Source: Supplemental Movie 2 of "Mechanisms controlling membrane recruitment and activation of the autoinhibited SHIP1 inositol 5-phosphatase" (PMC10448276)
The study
The authors use purified fluorescent proteins, artificial supported lipid bilayers and neutrophil-like cells to test how lipids and proteins control where SHIP1 goes on membranes and how active it is.

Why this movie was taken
It belongs to a set of reference recordings of known lipid-binding domains, against which SHIP1 is compared. No cells are present. The PH domain of human TAPP1, a PI(3,4)P2-binding domain, carries a SNAP tag labelled with the far-red dye Alexa Fluor 647. The glass-supported bilayer is 98% DOPC and 2% PI(3,4)P2; the figure legend gives about 1 pM protein for single-molecule imaging. Single-molecule TIRF microscopy lights only a thin layer at the glass, so bright spots report labelled protein at or very near the membrane. One greyscale panel; clock at top left runs from 0.00 to 19.90 s. Frames were collected every 50 ms and play at 20 per second. Scale bar 2 µm.

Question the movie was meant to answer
How do individual TAPP1 molecules behave at this membrane over time, including whether they appear, move or disappear, and how long they stay?

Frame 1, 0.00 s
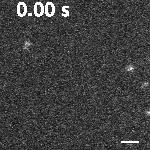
The system is a lipid-binding module reduced to its essentials: the PH domain of human TAPP1 in solution above a fluid DOPC bilayer, in which 2% of lipids are PI(3,4)P2. In cells, PI(3,4)P2 is made largely by PI 3-kinase followed by 5-phosphatases such as SHIP1, and TAPP1's PH domain recognises it by cradling the doubly phosphorylated inositol headgroup in a basic pocket. A domain that docks should diffuse with its lipid in the membrane plane until the bond breaks and it returns to solution. No enzyme here makes or consumes the lipid, so the recording probes binding, lateral diffusion and dwell time alone, giving a benchmark for SHIP1.

At time zero, a few TAPP1 domains are already on the membrane: about four Alexa 647 spots stand out, well separated, across a field roughly 17 µm wide. With lipid in vast excess, this sparse occupancy reflects the picomolar protein supply, not a shortage of binding sites. Each spot is probably one domain, though a single frame cannot prove it. The spot in the close-up is ragged and spread over nearly a micrometre, as a molecule diffusing during the exposure might look, but noise or slight defocus could contribute. Movement and residence time cannot yet be judged.

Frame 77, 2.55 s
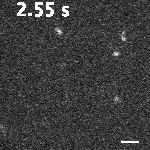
The bound TAPP1 PH domains are roaming the bilayer, as expected if each is docked to a lipid that diffuses freely. The upper-left molecule can be followed frame by frame throughout: it travels down, then up and across, doubles back and ends almost 4 µm from its start. Such reversals fit a random walk rather than flow or stage drift. Displacements of all tracked domains give a diffusion coefficient of about 2 µm²/s. In other work, GRP1's PH domain bound to PIP3 on supported bilayers diffuses about as fast as a single lipid (PMC3316598), so these domains are probably also held by about one lipid.

Occupancy stays near four to six. Four domains can be followed through most of the 2.55 s, so binding can last seconds, although two on the right come close enough for identities to be uncertain. The lower-left domain is first seen at 0.55 s, only about 1 µm from the left border, and it keeps touching the borders before and after moving inward, so it probably wandered in rather than landed. Only its signal at the left edge remains now. The stretched, ragged spots support the earlier idea of movement during exposure.

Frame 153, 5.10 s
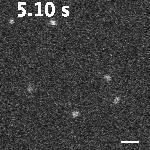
TAPP1 PH domains keep exploring the bilayer without settling anywhere, as expected for a domain carried by a mobile lipid. One makes a short, mobile visit. It appears right of centre at 3.70 s, 4 µm from any other spot and over 5 µm from any border, so it almost certainly landed from solution. It ranges over about 2.6 µm, thins to a streak at 4.10 s and is gone by 4.15 s, after only 0.4 s or so. Release is the simplest ending, though bleaching would look the same.

Two domains in the middle right meet. They share one spot at 3.55 s and again at 3.65 s, are 1.2 µm apart at 3.70 s and almost 5 µm apart by 4.20 s, so they show no lasting association. The domain at the lower-left edge travels about 6 µm inward by 4.15 s, then doubles back. Displacements in this interval again give about 1.9 µm²/s.

Six domains are now visible. At least one gain is lateral entry, because a domain appears at the top-left edge and moves inward. Visits therefore vary, from under half a second to several seconds.

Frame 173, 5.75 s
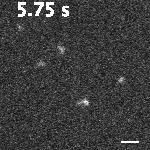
The TAPP1 PH domains stay bound while their lipids carry them across the bilayer, and this time two of them drift into each other's path. The lower-right domain moves down and leftward until it is about 1.7 µm from the lower-central one at 5.65 s. By 5.75 s a single bright, elongated spot lies between their last positions. Both domains are probably there, too close to resolve, so the fall from six spots to five need not mean dissociation. One could instead have unbound or bleached while the other moved; the spot's brightness and side lobe favour overlap but cannot settle it. An encounter is expected by chance at this mobility, and one frame is no evidence of binding between domains.

The other four can plausibly be followed throughout, with no clear landing from solution. Before the encounter, the lower-right domain became faint and smeared, then compact again, so dimming alone does not show release: fast movement during exposure probably spreads its light.

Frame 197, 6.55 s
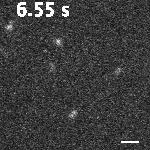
The close encounter near the bottom resolves into two TAPP1 PH domains, so the earlier fall in count was optical overlap, not release. By 5.90 s two spots lie about 1.4 µm apart. They part to almost 4 µm by 6.15 s, come back to about 2 µm at 6.25 s, then end more than 5 µm apart at 6.55 s. This changing spacing suggests independent diffusion, with no sign of stable pairing. One of the two was clearly brighter before the overlap, and the brighter spot afterwards is the one that moves down, so that one is probably the former lower-central domain.

Two upper-left domains have a similar near miss: they come within about 1 µm at 6.15 s, then part. By 6.55 s only one clear spot remains there. The other was last seen moving toward the nearby left edge and the clock label, so its loss is not a secure dissociation.

Another domain shows at the top-right corner from 5.80 to 6.15 s, then vanishes. Its position at the boundary favours lateral passage over brief binding. The other domains plausibly stay bound throughout, still wandering without a shared direction.

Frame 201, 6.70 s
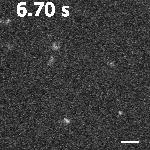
A TAPP1 PH domain has probably just landed from solution, but it behaves unlike the mobile visitor at 3.70 s. A small, compact spot appears at lower right at 6.60 s, over 3 µm from any edge, with no spot within several micrometres one frame earlier. It then stays within about 0.1 µm through 6.70 s, whereas the lower-central domain moves nearly 1 µm in a single 50 ms step. This near-immobility is unlike a domain on a freely diffusing lipid. It may be caught at a bilayer defect or on exposed glass, so this arrival should not yet be counted as PI(3,4)P2 binding.

The other domains keep diffusing, and those that alternate between sharp and smeared support motion blur. A faint domain at the left edge moves slightly inward by 6.70 s. It was already flickering at that edge while both upper-left neighbours were still visible, so it is probably a separate lateral entrant and not the neighbour missing at 6.55 s.

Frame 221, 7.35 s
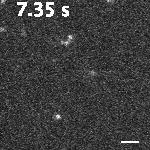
The stationary TAPP1 PH domain at lower right ends its visit almost as soon as it began: it is gone by 6.75 s, after about 0.15 s, with no spot nearby to which it moved. Release is the simplest reading, though bleaching or blinking would look the same. Because it never diffused, a brief non-specific contact remains more likely than docking to PI(3,4)P2, so it is a poor measure of dwell time.

The mobile domains persist. Two left of centre meet twice: they close to about 0.8 µm at 6.85 s, part to 2.4 µm at 7.00 s, overlap from 7.20 to 7.30 s and are resolved again, 0.7 µm apart, by 7.35 s. Their changing spacing argues against a stable pair. Another probably moves almost 4 µm leftward within 0.3 s, then turns back, while the lower-central domain ends only about 1 µm away. Single short tracks vary this much by chance, so different lipid binding need not be invoked.

Domains at the left and top boundaries are probably crossing laterally.

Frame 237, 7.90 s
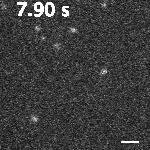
The close pair of TAPP1 PH domains now drifts apart, which supports independent diffusion over association. From 7.35 to 7.70 s they stay about 0.8 to 1.4 µm apart while their relative orientation keeps changing; by 7.90 s they are roughly 2.5 µm apart. That is a rather long time for fast walkers to remain neighbours, but it can happen by chance, and two domains joined to each other would not vary their spacing this much.

Domains also enter sideways. One at the left edge can probably be followed about 4 µm inward, and the one at the top boundary comes into clear view, strengthening the earlier reading of both as lateral passage. About eight domains are now visible, without a clear landing from solution.

The lower-central domain moves about 2.6 µm leftward, while the one right of centre shifts only about 1.3 µm net. It nearly fades at 7.80 s, then brightens again, so it probably stayed bound. No secure dissociation occurs.

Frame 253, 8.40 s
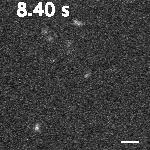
The TAPP1 PH domains mostly stay bound and wander locally over this half second. The upper-left pair, already about 1.3 µm apart, merges into one spot by 8.25 s and is resolved again, under 1 µm apart, at 8.40 s. Two diffusing domains too close to resolve would do this, so the momentary lower count is not dissociation, and their earlier, wider spacing argues against a rigid dimer.

The lower-left domain stays within roughly 1 µm after 8.00 s, while the one right of centre goes about 2.5 µm leftward, then partly back. Together, the trackable domains suggest diffusion near 1 µm²/s here, lower than the roughly 2 µm²/s before, but half a second of a few tracks is too little to call this a real slowing.

Domains near the top boundary vanish and briefly reappear, consistent with lateral crossing. A faint, compact spot left of centre flickers at one fixed place from 8.25 to 8.40 s; it may be another brief immobile contact, but is close to noise. No release is secure.

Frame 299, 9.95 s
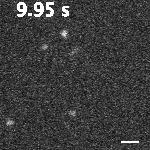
The lower-left TAPP1 PH domain breaks out of its slow spell while staying bound. It hovers within about 1 µm until 8.90 s, at roughly half its earlier diffusion rate, then covers 2–2.6 µm in three of the next four gaps of 0.25–0.3 s. Chance may explain the contrast, though briefly contacting a second lipid or a membrane defect could also slow a domain. It has now been followed, well apart from any neighbour, since 6.45 s, so this docking exceeds 3 s.

A bright domain enters at the top-right border by 8.75 s and moves inward to about 1.7 µm from the border at 9.30 s, then is absent from 9.35 s on. That is far to travel back in one frame, so release or bleaching is more likely than lateral exit.

The upper-left pair separates to 2.4 µm by 8.90 s, further evidence against a dimer. Four upper domains crowd together at 9.70 s; by 9.95 s three spots remain, one unusually bright between two former neighbours. Overlap is likelier than release.

The faint stationary spot left of centre sharpens at 8.45–8.50 s, disappears and returns at the same place from 8.85 to 8.95 s, strengthening the immobile-contact reading.

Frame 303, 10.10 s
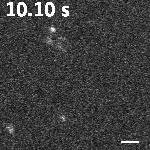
The crowded TAPP1 PH domains separate without leaving the membrane, which supports overlap rather than release as the reason for the brief drop to three upper spots. By 10.00 s the unusually bright spot has given way to a bright domain and a fainter one about 1.2 µm apart. They reach roughly 1.7 µm at 10.05 s, restoring the four upper domains. A fresh landing beside the bright domain cannot be excluded, but re-emergence of the hidden neighbour is simpler.

Those four domains stay within a few micrometres of each other, but their spacing changes from frame to frame, so this is probably a chance gathering and not a cluster. At 10.10 s the two on the right fade into diffuse streaks while the upper-left one stays compact. Unequal movement during the exposure would explain this, so the dimming is not yet evidence of dissociation.

The lower-central and lower-left domains remain bound and mobile, with shifts of about 1 µm, and no release is secure.

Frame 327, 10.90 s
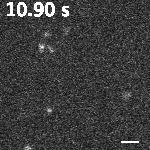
A TAPP1 PH domain has probably just docked from solution and begun to diffuse. A faint, diffuse spot appears on the right at 10.80 s, 2 µm from the nearest edge, where no spot lay within several micrometres at 10.75 s. At about 2 µm²/s a domain typically moves only about 0.6 µm in one frame, so lateral entry is unlikely. Unlike the earlier immobile arrival, it shifts nearly 1 µm by 10.85 s and remains spread out at 10.90 s, which fits binding to a mobile lipid.

The upper domains keep exchanging neighbours. Two stay close, mostly as one elongated spot, from 10.20 to 10.50 s, then separate to about 1.5 µm by 10.60 s, so this again looks like an encounter without durable pairing. The drop to two upper spots at 10.75 s and return to four are best explained by overlap.

The lower-left domain reaches the bottom boundary at 10.55 s, about 4 s after it could first be followed alone, disappears and probably re-enters by 10.85 s. Such a loss would falsely shorten its dwell time. The lower-central domain remains bound and mobile.

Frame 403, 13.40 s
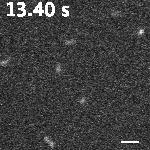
The TAPP1 PH domain that docked on the right probably completes a whole mobile visit. It wanders to the right boundary, skirts it from about 11.5 to 12.2 s, comes back inward and is clear until 13.15 s, then is gone by 13.20 s, nearly 5 µm from any border and over 4 µm from its nearest neighbour. Overlap and lateral exit are therefore unlikely, and release or bleaching ends a stay of about 2.4 s, unless another domain replaced it at the border.

A second landing is likely at 12.70 s: a bright domain appears at upper right, 2 µm from the nearest edge, with nothing there one frame before, and then diffuses.

The upper gathering breaks up. One member reaches the top border near 11.3 s, another the left border near 11.55 s, and the rest overlap at 12.15 s but are resolved again by 12.30 s. Lateral exit and overlap explain the lower counts and favour a chance gathering over a cluster. The lower-left and lower-central domains meet near 12.20 s and part; their unequal brightness suggests the brighter one stays nearer the bottom. Occupancy stays at about six to eight.

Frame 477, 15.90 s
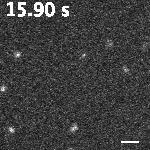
The TAPP1 PH domains gather and scatter by chance while bound to mobile lipid, and several arrive or leave away from the borders. Three near the centre, followed since 13.40 s, repeatedly overlap between 14.30 and 15.00 s, then lie roughly 3 µm or more apart by 15.50 s. Their changing arrangement argues again against a cluster.

A left-hand domain smears at 14.25 s and is absent from 14.30 s, over 3 µm from the border, so it was probably released or bleached. At lower right a domain appears at 14.30 s, 3 µm from the bottom edge, while an earlier visitor is still leaving at that edge, so it probably landed from solution. It stays mobile for 1.2 s and then reaches the bottom border at 15.50 s; its end is lateral exit, not release. Another bright domain lands at left at 15.75 s, 2 µm inside the border where nothing was visible a frame earlier.

The bright lower-central domain is followed from 14.10 s onward, so docking again exceeds 1.5 s. Occupancy is about seven to nine, showing no net depletion by bleaching.

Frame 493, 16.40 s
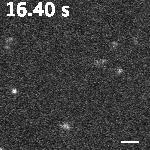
The TAPP1 PH domains stay docked through this half second while their lipids carry them around. All seven clear domains seen at 15.90 s can plausibly be followed throughout, with no secure landing or release in the interior. Steps over 0.1 s are mostly about 0.4–1.5 µm, yet several domains finish within roughly 1 µm of their start. The lower-central one moves up and right, then back left. Such reversals fit a random walk, again near 1–2 µm²/s.

A central domain goes about 2 µm rightward and joins two others in a loose group. It passes within about 1.5 µm of its upper neighbour at 16.15–16.20 s, then is 2 µm or more from each at 16.40 s, so there is no sign of association. The upper-left domain splits into two dim lobes; fast movement during the exposure is likely, though a second domain is possible.

Turnover is confined to the borders: a faint domain moves in from the right, the lower-left one reaches the corner, and another shows at the bottom from 16.05 to 16.35 s. These look like lateral crossings, which would cut apparent dwell times short.

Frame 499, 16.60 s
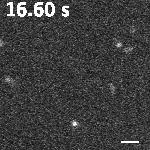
The TAPP1 PH domains stay docked, and the loose group at upper right closes into a true encounter. The central domain approaches its upper neighbour from about 2.5 µm to 1.2 µm by 16.50 s. The two probably share one elongated spot at 16.55 s and are resolved again, about 1.2 µm apart, at 16.60 s. The brief loss of a spot therefore looks like overlap, and a single meeting gives no evidence of pairing.

The group's third domain nearly fades at 16.50 s, then reappears nearby and moves about 1.4 µm downward in the last 50 ms, so it probably stayed bound while motion spread its light. The left-hand domain likewise smears as it takes a step of over 1 µm, whereas the lower-central one becomes compact after a slow drift.

The two lobes at upper left give way to one compact spot, favouring a single fast-moving domain, which then reaches the left boundary. No secure landing or release occurs.

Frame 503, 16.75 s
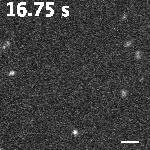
The TAPP1 PH domains stay docked, and one shows almost directly why brightness is a poor guide to release. The lower-central domain smears into a dim streak at 16.65 s along the direction it is travelling. It then condenses to a bright spot by 16.75 s, about 1 µm from its start, when it shifts only about 0.1 µm between frames. The domain right of centre likewise thins to a diagonal streak at 16.70 s, then is clear again further along the same direction. Both fit motion blur during continuous binding better than unbinding and landing.

The pair that met at upper right moves apart to about 2 µm by 16.70 s, then lies about 1.6 µm apart, so the encounter again left no fixed pairing. The domain at the left boundary comes back inward and shows two lobes again, so a second domain there remains possible.

A faint signal near the right edge is close to noise. All seven clear domains plausibly persist.

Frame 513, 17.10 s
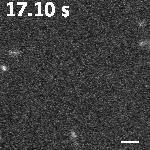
A TAPP1 PH domain on the right has probably left the membrane, another interior loss like those near 13.20 and 14.30 s. It is distinct at 16.75 s, nearly 3 µm from the right edge, leaves only a faint trace slightly nearer the edge at 16.80 s and is absent from 16.85 s on, with no spot reappearing nearby through 17.10 s. At about 2 µm²/s a domain typically moves under 1 µm in 0.1 s, so lateral escape is unlikely, and no neighbour is close enough to hide it. Because it had been moving, release from mobile PI(3,4)P2 is plausible, but bleaching or blinking would look the same.

Other domains stay docked. The left-hand one reaches the boundary by 16.80 s and comes slightly inward by 17.05 s, as lateral diffusion predicts. The upper-left one is single and compact until 17.05 s, then smears into a streak, weakening the suggestion of a second domain there. The lower-central one stays within about 1 µm.

At upper right, domains drift toward the edge; by 17.10 s one streak lies near it, so two may overlap or one may have crossed out. A corner signal also disappears, probably sideways.

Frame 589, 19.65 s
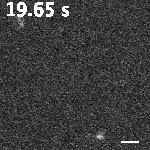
The membrane in view holds fewer and fewer TAPP1 PH domains over this interval, while those still docked keep wandering. About five clear spots become two by 19.65 s, with no landing seen in the empty centre. Most losses can be watched reaching a border, so chance exit into the surrounding bilayer explains most of the fall; single spots do not dim overall, and no loss is clearly interior.

The left-hand pair meets: the two share one bright spot near 17.25 s and are about 2 µm apart again by 17.35 s, another encounter without pairing. One then moves up under the clock label by 18.10 s, and the other slips along the left border. The domain near the top left at 19.20 s may be one of them returning.

A bright domain enters at the right border at 18.00 s, moves inward, overlaps a fainter one at upper right near 18.95 s, and a bright spot then leaves to the top border by 19.10 s, so this loss is lateral exit. The bright lower-central domain repeatedly touches the bottom border between 17.15 and 18.70 s, then comes inward. If it is also the domain followed since 14.10 s, its visit exceeds 5 s, though a swap at the border is possible.

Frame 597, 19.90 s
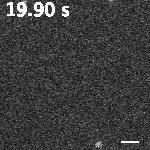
The last TAPP1 PH domains in view stay docked and mobile to the end, with no secure release or interior landing. The lower-central domain takes unequal steps, from about 0.1 to 0.7 µm in 50 ms. It moves down, partly back, then down again, finishing about 0.6 µm from the bottom border. This still fits a random walk on mobile lipid.

The upper-left domain smears, then slips under the clock label by 19.85 s, so its disappearance is not evidence of unbinding. A further domain, probably the bright one that reached the top border at 19.10 s, still skirts that border, which supports exchange with surrounding membrane as the main reason the local count fell.

Overall, TAPP1 domains diffuse freely at about 1.9 µm²/s while bound. Interior landings and losses do occur but are few, and a single bright domain was probably followed for about 8 s. Border crossings and bleaching leave the true dwell-time distribution unresolved, although visits plainly often last seconds.

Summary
The TAPP1 PH domain docks from solution onto PI(3,4)P2, and the fluid bilayer then carries it sideways until it lets go. About four domains are bound at 0.00 s. Occupancy rises to roughly seven to nine by 15.90 s and falls to about two by 19.65 s, mostly because domains wander out of view. Scarce protein, not scarce lipid, keeps the membrane nearly empty.

Bound domains take irregular, reversing steps. Mean square displacement grows linearly to 1 s, giving free diffusion at about 1.9 µm²/s. GRP1's PH domain on supported bilayers likewise moves about as fast as a single lipid (PMC3316598), whereas LactC2 on 10% PS, in the same set of movies, moves several times more slowly. Domains meet, overlap and part without lasting pairs (3.40–4.20, 5.75–6.55, 6.85–7.90 and 17.20–17.35 s), and an upper gathering disperses between 9.70 and 12.30 s. Fast movement smears domains into dim streaks, so dimming alone does not mean release.

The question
The movie shows all three behaviours: domains move almost all the time, and a few appear or disappear away from the borders. Likely landings of mobile domains occur at 3.70, 10.80, 12.70, 14.30 and 15.75 s. Likely losses occur at 4.15, 13.20, 14.30 and 16.85 s, and probably at 9.35 s; release, bleaching and blinking look alike.

Visits vary. Two with both ends probably seen last about 0.4 s (3.70–4.10 s) and 2.4 s (10.80–13.15 s). A bright domain can be followed alone for about 4 s (6.45–10.55 s), and probably for 8 s if its brightness identifies it through the 3.55 and 5.75 s encounters, until it reaches the border. Over about 77 s of bound time more than 2 µm from a border, four clear losses of mobile domains were found, so stays typically last seconds or longer. Few events, and losses hidden by borders or overlap, leave the mean poorly fixed. In COS-7 cells a single TAPP1 PH domain stays only about 90 ms (PMC6400549), so the simple, PI(3,4)P2-rich bilayer probably favours longer stays.

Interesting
1. A domain stays still from 6.60 to 6.70 s and is gone by 6.75 s, and a faint spot recurs at one place at 8.25–8.50 and 8.85–8.95 s. These may be contacts with bilayer defects or glass rather than PI(3,4)P2. Confidence is moderate. Bilayers lacking PI(3,4)P2, or a PH mutant that cannot bind it, should retain such contacts.

2. The lower-left domain hovers within about 1 µm from 8.05 to 8.95 s, then takes 2–2.6 µm steps. Simple diffusion would confine a domain this tightly in well under 1% of such windows, and two other tracks show similar spells (near 0.5 and 4.75 s). A brief second lipid contact is possible, but confidence is low. Testing many tracks for two diffusive states at varied PI(3,4)P2 densities would help.

3. Domains seem to fall into two brightness groups, about 1.5-fold apart, that differ little in mobility. Unequal labelling or dye state is a likelier cause than dimers, because diffusion is similar. Confidence is moderate; step-bleaching of single spots and two-colour co-tracking would test this.

